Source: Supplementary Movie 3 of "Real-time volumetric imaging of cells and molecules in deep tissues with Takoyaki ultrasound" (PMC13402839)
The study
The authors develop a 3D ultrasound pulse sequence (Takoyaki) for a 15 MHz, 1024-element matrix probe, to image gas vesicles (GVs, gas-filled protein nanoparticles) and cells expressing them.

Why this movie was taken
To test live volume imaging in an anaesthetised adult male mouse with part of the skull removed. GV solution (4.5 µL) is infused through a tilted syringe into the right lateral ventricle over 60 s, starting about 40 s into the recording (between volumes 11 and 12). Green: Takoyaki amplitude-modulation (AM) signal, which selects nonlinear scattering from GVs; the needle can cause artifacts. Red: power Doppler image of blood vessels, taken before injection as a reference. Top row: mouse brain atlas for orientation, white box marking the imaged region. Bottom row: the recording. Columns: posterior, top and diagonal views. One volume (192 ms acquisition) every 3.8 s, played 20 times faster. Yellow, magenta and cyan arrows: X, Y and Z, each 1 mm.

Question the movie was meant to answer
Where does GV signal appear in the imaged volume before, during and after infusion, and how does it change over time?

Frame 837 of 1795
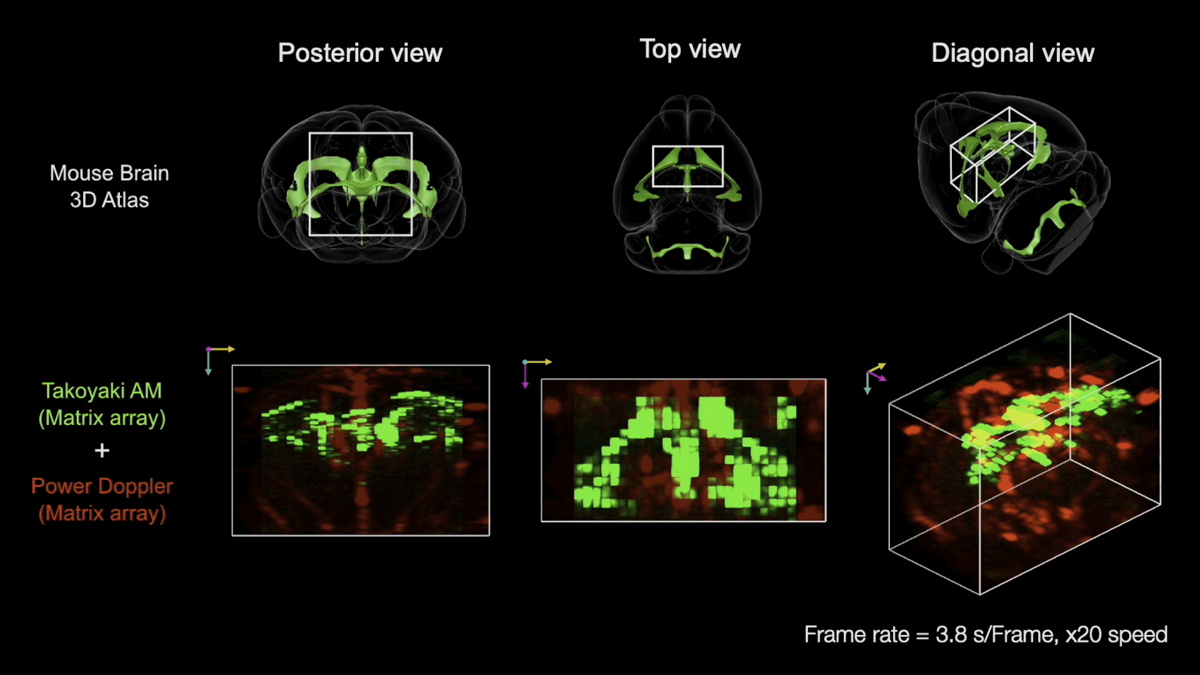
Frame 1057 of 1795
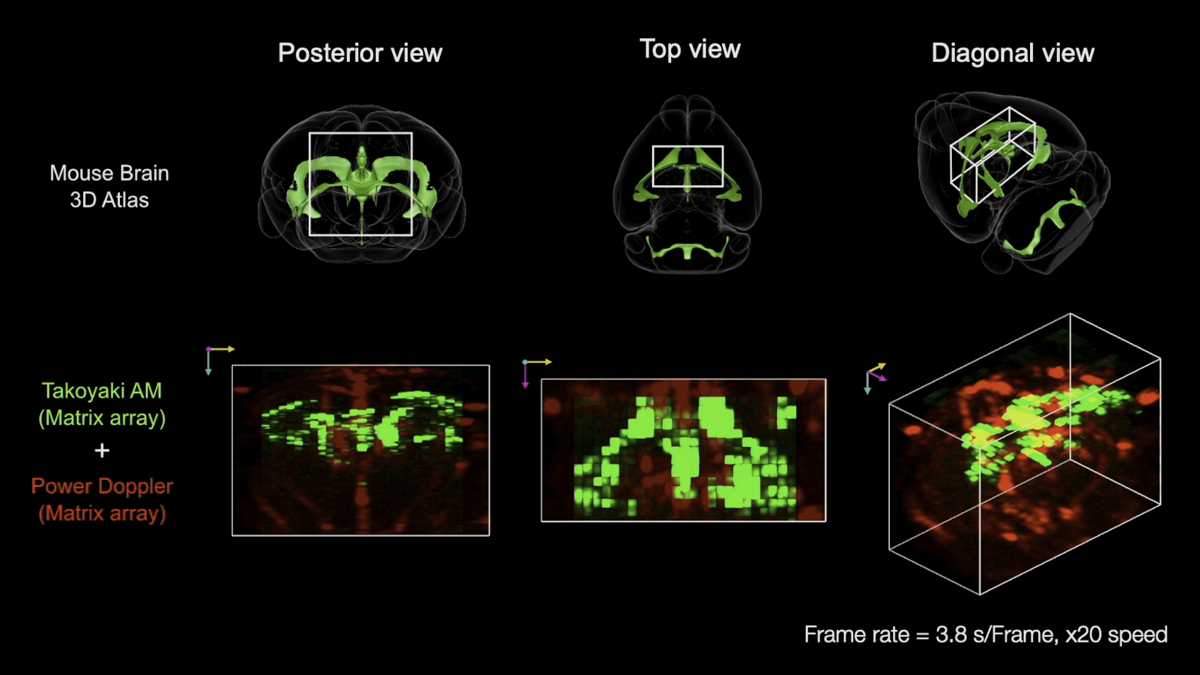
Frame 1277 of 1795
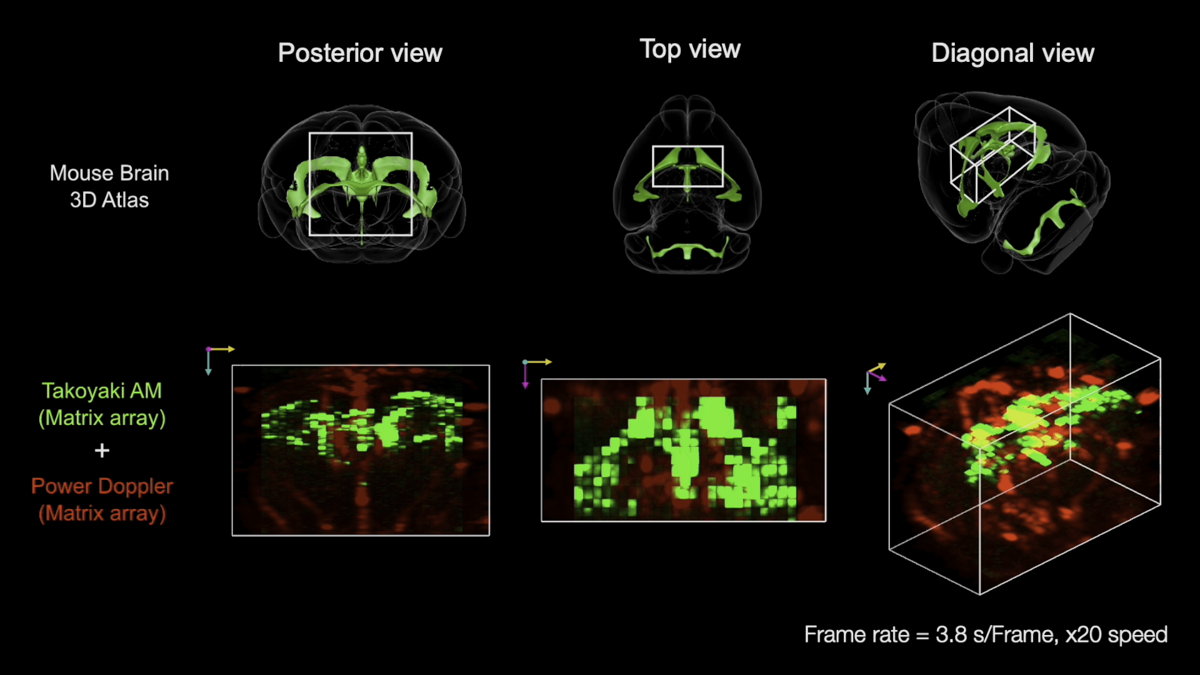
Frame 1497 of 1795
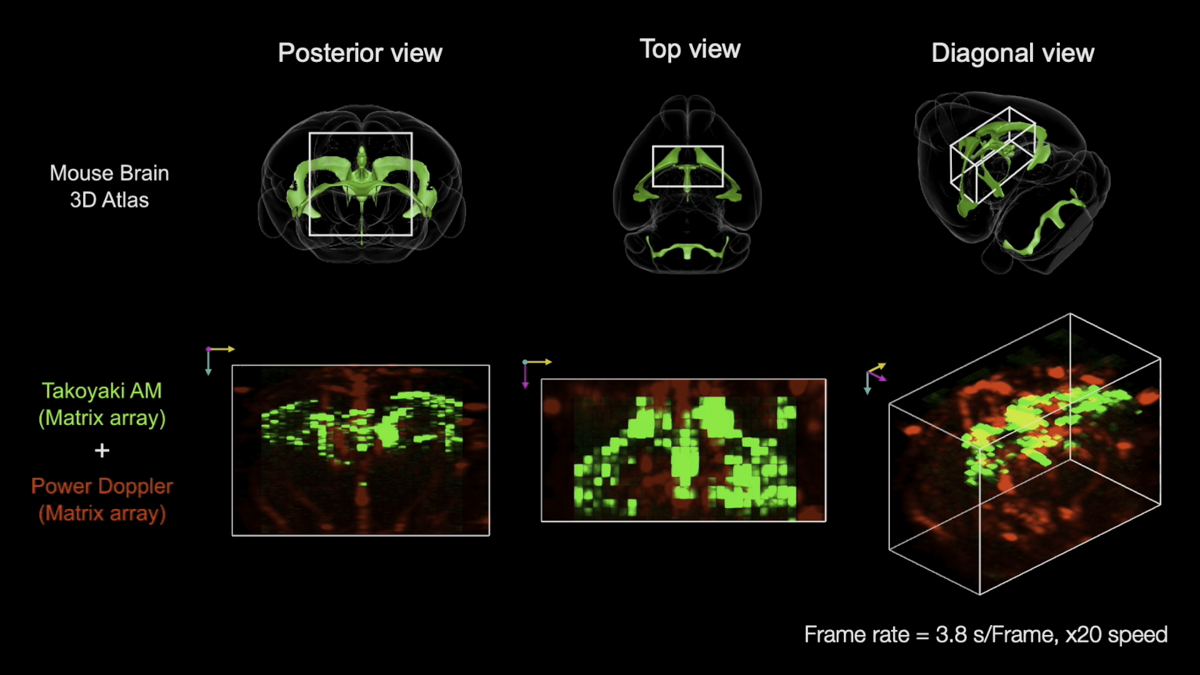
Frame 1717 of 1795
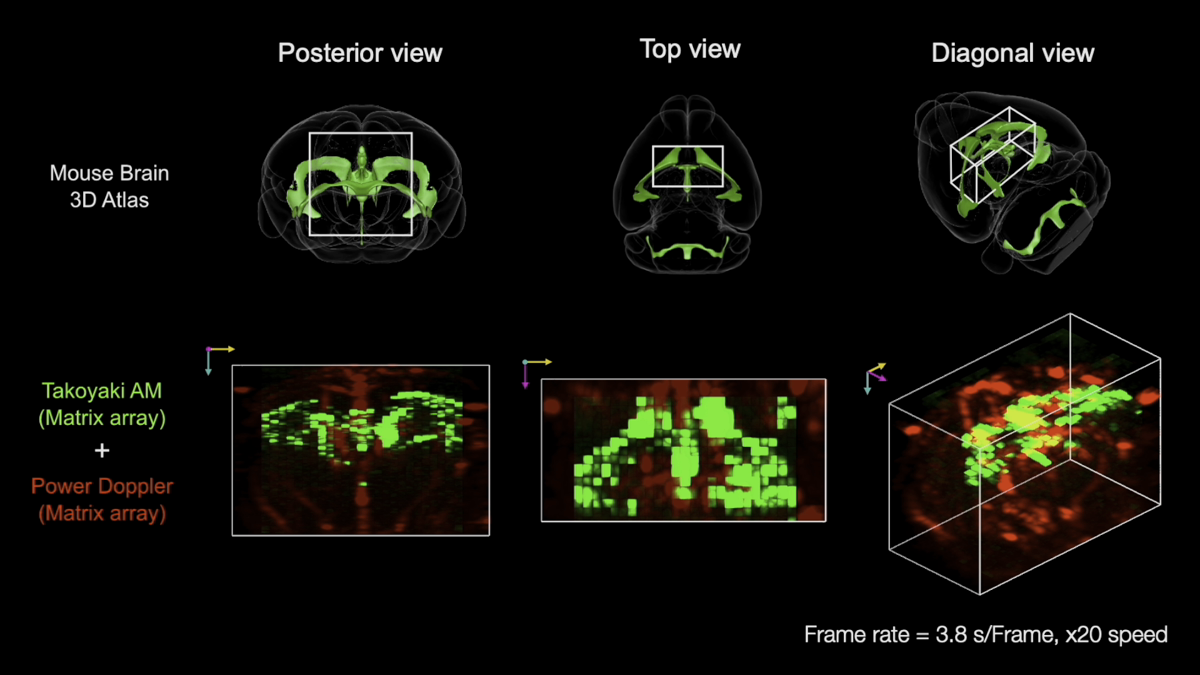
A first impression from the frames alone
A deep midline AM focus appears minutes after infusion and brightens in place while the strip above it stays nearly constant. Seen: the spot is at background before, during and soon after infusion. It flickers from about frames 750-840, is steady by about 1277, and is bright and level by 1497-1717. It does not move, and no continuous path joins it to the strip. Inference: gas vesicles (GVs) may reach the ventral third ventricle on a slow route separate from the fast dorsal filling. In the mouse the interthalamic adhesion separates dorsal and ventral parts of the third ventricle, which could explain a two-step filling. Artifact alternatives are nonlinear propagation (sound distorted in the GV-filled strip makes an ordinary deep scatterer appear in AM), reverberation, or unmasking as shadowing falls. A simple propagation artifact should appear as soon as the strip fills, so the delay argues against it but does not exclude it. Buoyancy would oppose downward movement.

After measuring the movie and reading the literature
Late gas-vesicle signal in front midline third ventricle
In one of two mice, a small spot deep in the brain midline lit up slowly over minutes after contrast particles were infused into a ventricle; the particles were probably in the third ventricle, but whether they arrived late or only became visible late is untested.

The decisive tests, early BURST, raw AM and selective collapse of dorsal gas vesicles (GVs), cannot be run from this movie, so why the focus is late stays open. What is seen, in one of two mice, is a small deep midline focus that brightens over minutes after the dorsal ventricles have filled. It never moves, its late gain is 191 grey levels against at most 6 elsewhere in the deep field, and it is half-bright near 363 s.

The first account needs three changes. A weak transient at 60-100 s fades by 105-140 s before the steady rise, so the spot was not silent during infusion. It lies near the anterior edge, about a millimetre in front of the bright ventral strip blob, not beneath it. And three of four other late-rising sites share its timing, one at the dorsal margin of the contralateral ventricle; these were picked after the fact, and display clipping helps curves look alike.

Anatomy favours real GVs. BURST, taken afterwards in the same mouse, forms a ring round a dark hole, which I infer is the interthalamic adhesion, and the focus lines up with the ring's anterior limb. Against this, BURST at the focus depth is a weak band between stronger signal above and below, and I could not verify registration. It remains above the neighbouring tissue.

Slow mixing after infusion is my preferred cause, at about even odds. Unmasking is the serious rival: the transient, dip and regrowth are what shadowing would give, and in the contralateral ventricle the shallowest layer dims while the layers below brighten. Against it, a site with no visible GVs above it also rises late, and the midline and ipsilateral columns lack that pattern. Propagation artefact is unlikely for the late focus but could explain the early transient. The paper's contralateral curve in this mouse changes little after infusion, so it lends mixing little support.

The paper shows the focus in Fig. 4d (last frame) and Fig. 5c without comment, reports the ventral third ventricle by BURST, calls AM limited to dorsal regions, and plots only the dorsal part. A review already says most net flow takes the dorsal route while cilia dominate the ventral part. The second mouse has no midline AM focus, though it has an off-midline deep one at frame 300 and not at frame 25. What is left as new is one unplotted time course in one animal, a minor result.

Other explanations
1. Unmasking (about 30%): GVs arrive during infusion, are shadowed as the dorsal pool fills, then reappear. For: transient, dip, regrowth; slow trend correlation with strip -0.94 (weak because any two monotonic trends correlate); authors mention shadowing; in the contralateral ventricle the shallowest fifth of each column dims (-34.9) while the next two fifths brighten (+52.4, +61.8), as loss of shading would give, although a 1 px vertical shift there could also give this. Against: focus not under the strip's ventral blob; only about 9% displayed strip loss; a dorsal-margin site with no visible GVs above it also rises late; midline and ipsilateral columns do not show the depth pattern.
2. Nonlinear propagation or reverberation (about 12%). For: Doppler vessel column at the midline; strip top-to-bottom spacing (about 411 to 447 px) equals the gap from strip to focus; other faint deep foci appear with the transient. Against: different Y, delay of minutes, high-frequency correlation with strip 0.02.
3. Global gain, position or window change (about 8%). For: shared timing at several sites; 1 px shift contralaterally. Against: no shift over the midline or whole pattern, many sites fall, deep background flat.

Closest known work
Nearest: PMC7017332 (passages opened), a review stating that CSF flows either dorsally or ventrally at the junction, that the two parts of the mouse third ventricle are much more separated than in humans, and that most oscillatory net flow will take the dorsal route, leaving the ventral part dominated by cilia. Same: predicts fast dorsal, slow ventral filling. Differs: explants and argument, no in vivo filling curve. PMC13402839 (source, opened): BURST shows ventral third ventricle GVs in the same mouse; no AM time course or comment. PMC12224956 (passages opened): MRI after lateral-ventricle infusion in mice, tracer in the third ventricle within 10 min, slow clearance under 2-3% isoflurane; no dorsal/ventral split in the passages read. PMC12176260 seen as abstract only. Left as new: one unplotted in vivo time course of one focus in one mouse.

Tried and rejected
Noise: rejected. Whole-pattern drift: best shift 0 px, but -1 px contralaterally. Copy of strip brightness: high-frequency correlation 0.02 with strip, -0.14 with its bottom blob. Directly below the strip blob: disfavoured by top-view matching (peak r 0.49, 99.9th percentile 0.42). Common brightening with depth in all GV columns: not seen overall, but present in the contralateral columns, so unmasking is not rejected. The AM/BURST comparison ran on two of four views before a script error. Movies 1 and 2 were not opened because they show phantoms and tumours.

